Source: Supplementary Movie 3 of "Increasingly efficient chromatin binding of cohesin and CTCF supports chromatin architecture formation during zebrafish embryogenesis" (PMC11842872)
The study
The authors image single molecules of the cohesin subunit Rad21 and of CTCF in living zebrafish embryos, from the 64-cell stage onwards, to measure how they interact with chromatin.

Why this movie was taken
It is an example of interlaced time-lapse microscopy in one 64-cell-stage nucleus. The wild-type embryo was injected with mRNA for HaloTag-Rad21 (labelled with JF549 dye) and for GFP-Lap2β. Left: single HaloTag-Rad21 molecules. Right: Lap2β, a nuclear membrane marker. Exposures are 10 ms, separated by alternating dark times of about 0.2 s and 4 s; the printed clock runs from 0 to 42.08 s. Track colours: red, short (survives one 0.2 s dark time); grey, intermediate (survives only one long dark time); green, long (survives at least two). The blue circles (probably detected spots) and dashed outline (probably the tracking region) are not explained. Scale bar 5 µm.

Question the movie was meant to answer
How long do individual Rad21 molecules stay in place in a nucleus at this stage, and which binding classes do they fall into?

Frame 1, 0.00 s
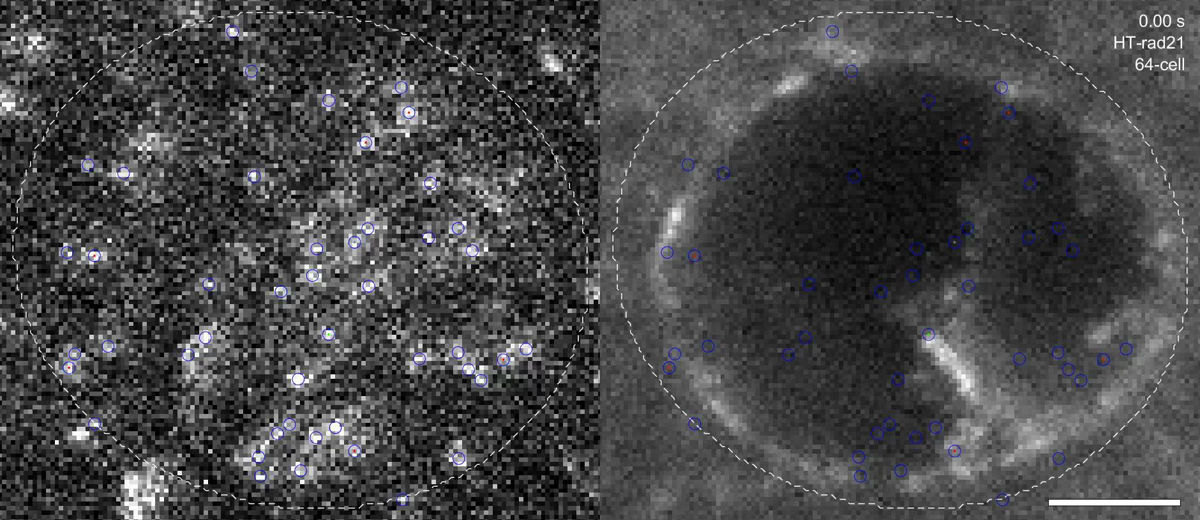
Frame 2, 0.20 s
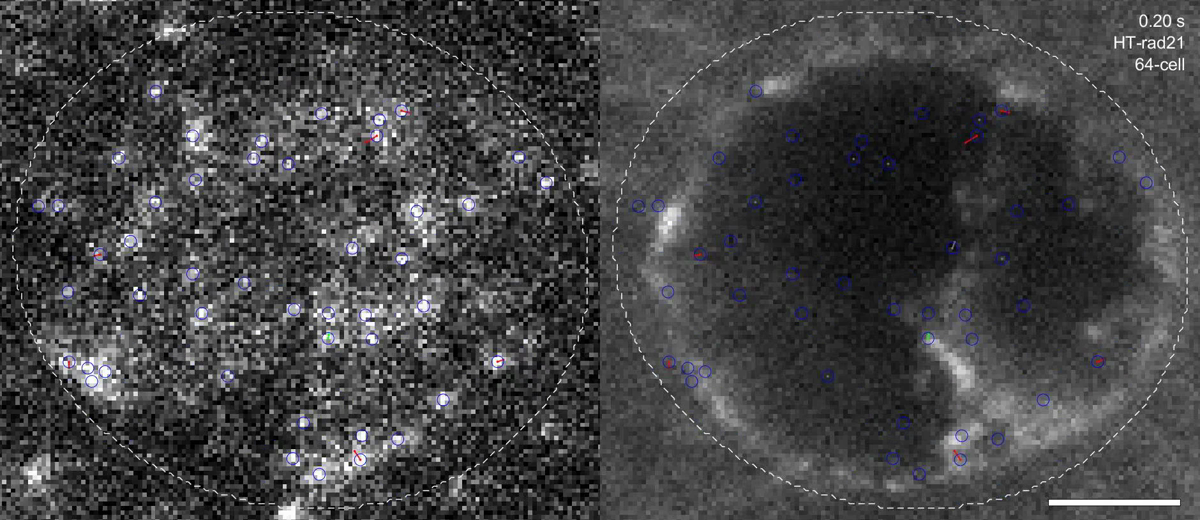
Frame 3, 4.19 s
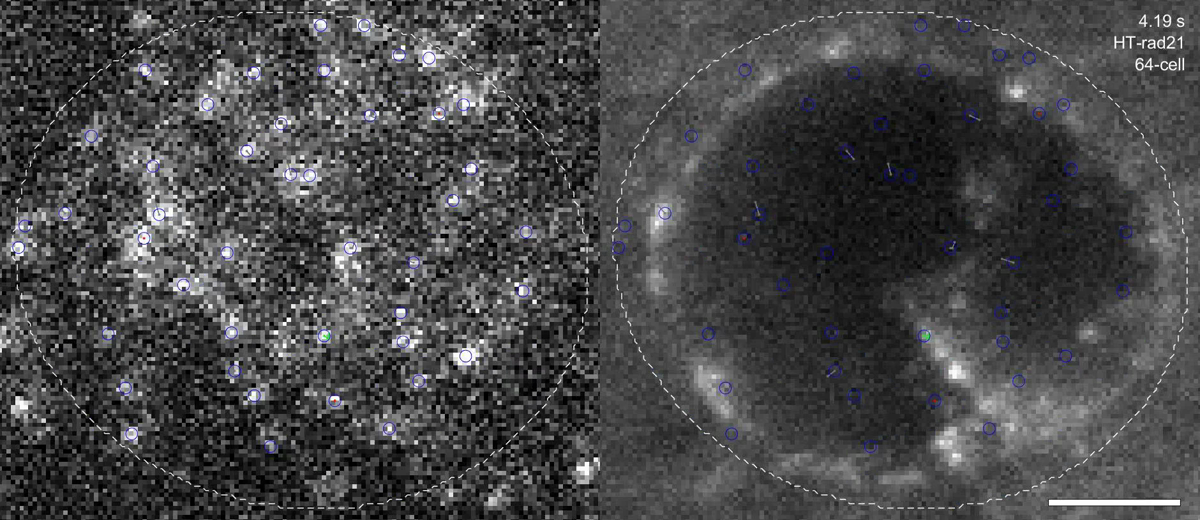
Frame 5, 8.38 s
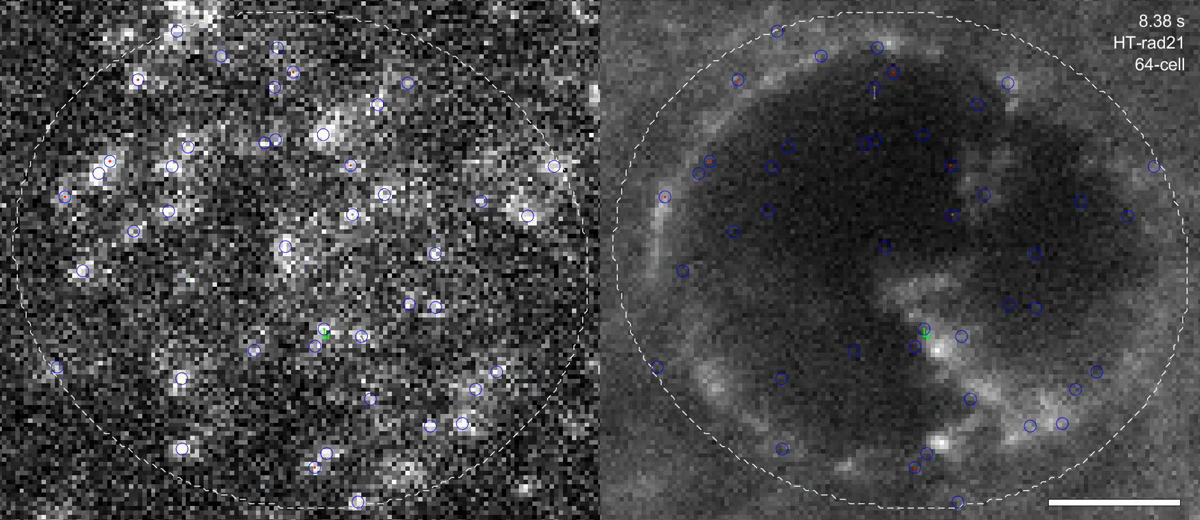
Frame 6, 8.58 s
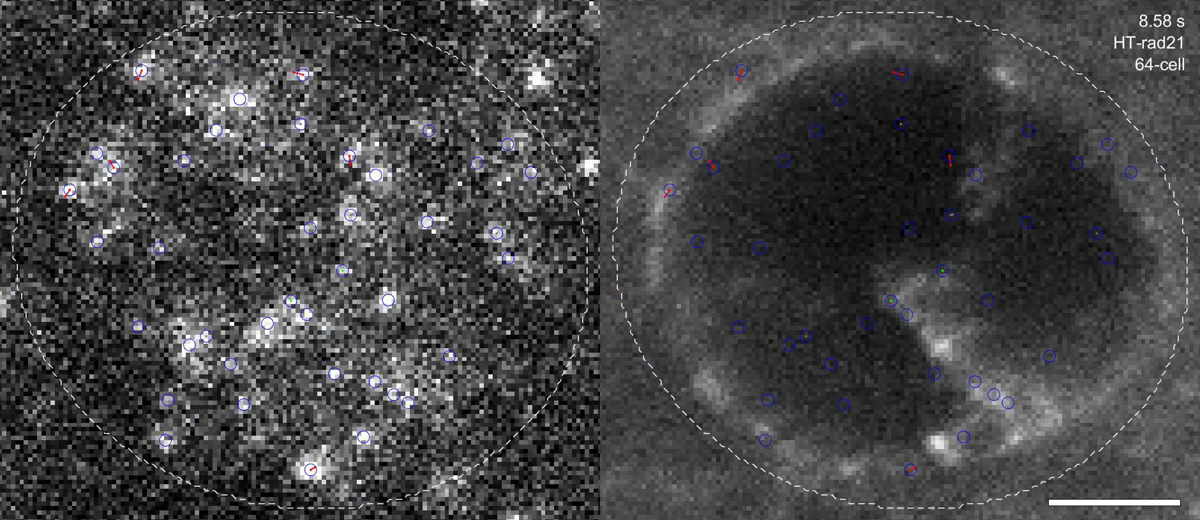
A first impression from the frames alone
Long tracks start and stop mostly across the 0.2 s dark times, not the 4 s ones. Seen: four of five long tracks end across a 0.2 s gap (8.38-8.58, 16.75-16.95, 20.94-21.14 and 37.70-37.90 s), and three of the four with a visible start appear across one (two at 8.58 s, one at 29.52 s). That is seven of nine boundaries in gaps that fill only about 5% of the recording. Inference: if cohesin binding and release happened at a constant rate in real time, nearly all boundaries should fall in the 4 s gaps. Bleaching per exposure could explain the ends but not the starts. Better candidates are missed detections, dye blinking, or false links across the long gap whose partner is gone at the next exposure. Some long residences may therefore be cut short and others spuriously joined, which bears directly on the binding classes. Nine events is a small sample.

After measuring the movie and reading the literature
Long-track endings follow from the class rule
In this one nucleus, 7 of 9 starts and ends of long-lived cohesin tracks fall across the brief 0.2 s pauses, but the rule that defines a "long" track produces the same pattern from randomised spots, so it is no evidence of a new cohesin behaviour.

What could not be tested comes first. No interlaced movie here has a histone or density-matched control, so the share of track breakage due to missed spots, bleaching, motion or false links is unmeasured. There are nine events in one nucleus. The other interlaced movie does not show a short-gap majority (6 of 12).

The observation is correct. Three of four visible starts and four of five ends of the long cohesin tracks fall across 0.2 s gaps, and independent re-linking agrees.

The missing ingredient is how a track earns the name "long". It must cross two 4 s gaps. Exposures come in pairs, so a 4 s gap always lands on the first exposure of a pair and the next hurdle is always a 0.2 s gap. The shortest qualifying track is bordered by a 0.2 s gap at each end. Randomised spots show the effect: 91% short-gap boundaries after shuffling frames and 90% after moving spots. Asking instead for two short gaps flips the real result to 1 short and 8 long. With no class rule it is 12 and 12. Links succeed equally often across both gaps, 0.132 and 0.135.

The reader's logic is partly right. Perfectly detected molecules leaving at a constant rate would give about 7% short boundaries, or 31% with chance spots added, so breakage here follows exposures more than seconds. The authors' tracking allowed no gap frames, so one missed spot ends a track, and their software paper already says tracking errors accrue per frame. Bleaching alone cannot make the starts. Planted molecules detected 40-60% of the time reproduce the fraction (0.65-0.75), but raw brightness at the missing exposures does not show dim, missed spots, so missed detection remains an inference.

The five tracks are not simply chance chains: randomised spots give 0.25-0.58 long tracks per movie. In Movie 4, where links are far more reliable, the rule predicts a weaker excess, roughly 0.6, and 6 of 12 is compatible.

The paper plots no boundaries by gap type in the figures viewed. Its long-track survival at this stage, about 10 s, is near the permitted minimum; that fits frequent breakage or short residence alike.

A by-product: 76 short plus intermediate tracks against 58 to 76 expected by chance, depending on the null (P from 0.006 to 0.50). Chance links may be most of these tracks in this nucleus, but similar short fractions in sparser CTCF and mutant data argue against density as the whole account.

Verdict: observation confirmed, explanation incomplete; a consequence of the class rule with per-exposure loss, not shown to be cohesin behaviour.

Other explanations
(a) Constant-rate binding and release, perfectly detected: 0.01. Simulation gives 6-7% short boundaries. With chance spots added it rises to 31%, where 7 or more of 9 has P about 0.004 (p=0.3). (b) Bound molecules often missed per frame, about 0.6 as a contributor. Planted molecules plus chance spots give 0.52 short at 80% detection, 0.65-0.70 at 60%, 0.75 at 40%. Movie 4 shows one site lost and later re-found (frames 1-6, 8-13, near 229,390). Against: intensity beyond short-gap boundaries is near background: 12.5 at ends (n=4), -0.6 at starts (n=3), against 2.5 (s.d. 19) at random sites and 52 at detections; intermediate tracks -1.4 (n=32). Marginally dim misses are therefore not shown. (c) Chance links lengthening or joining tracks, about 0.5 as a contributor: null link probability 0.096 of 0.135; against it alone, the excess of long tracks. (d) Bleaching alone, 0.03: cannot make starts. (e) Biological or light-triggered release tied to exposure pairs, 0.01: equal link probabilities and the mirror test oppose it.

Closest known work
Nearest: PMC8096815 (TrackIt, the tracking software; opened by passages). Same: tracks end by tracking error with a probability after each frame, like bleaching, through missed detections, radius or mix-ups at high density. Different: no test of boundaries by gap type in interlaced imaging in those passages. PMC6283880 (introduces interlaced microscopy in zebrafish; opened by passages): sorts by dark times survived and corrects for exponential binding and bleaching; no boundary-by-gap test there. PMC11842872 (source; opened by passages): no such test found. Left as new: only the arithmetic remark that the two-long-gap rule favours short-gap boundaries, a consequence of the definition. Five searches are not exhaustive.

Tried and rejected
Radii 9-27 px scanned; 13-13.5 px best matches displayed colours. First circle threshold lost some tracked circles and was corrected. My re-linking of Movie 4 splits some displayed tracks (6 short, 5 long of 11), so its boundaries were read from the overlay (6 of 12). Raw-intensity test for missed spots: no clear residual signal; re-detection two frames on 7/30 for intermediate tracks against 0.14 at random sites, 2/4 for long tracks. Positive control: simulated perfect binding gives 7% short, so the boundary measure can return the opposite answer. The by-product lost strength under a wider jitter (P=0.006), so its probability was lowered.

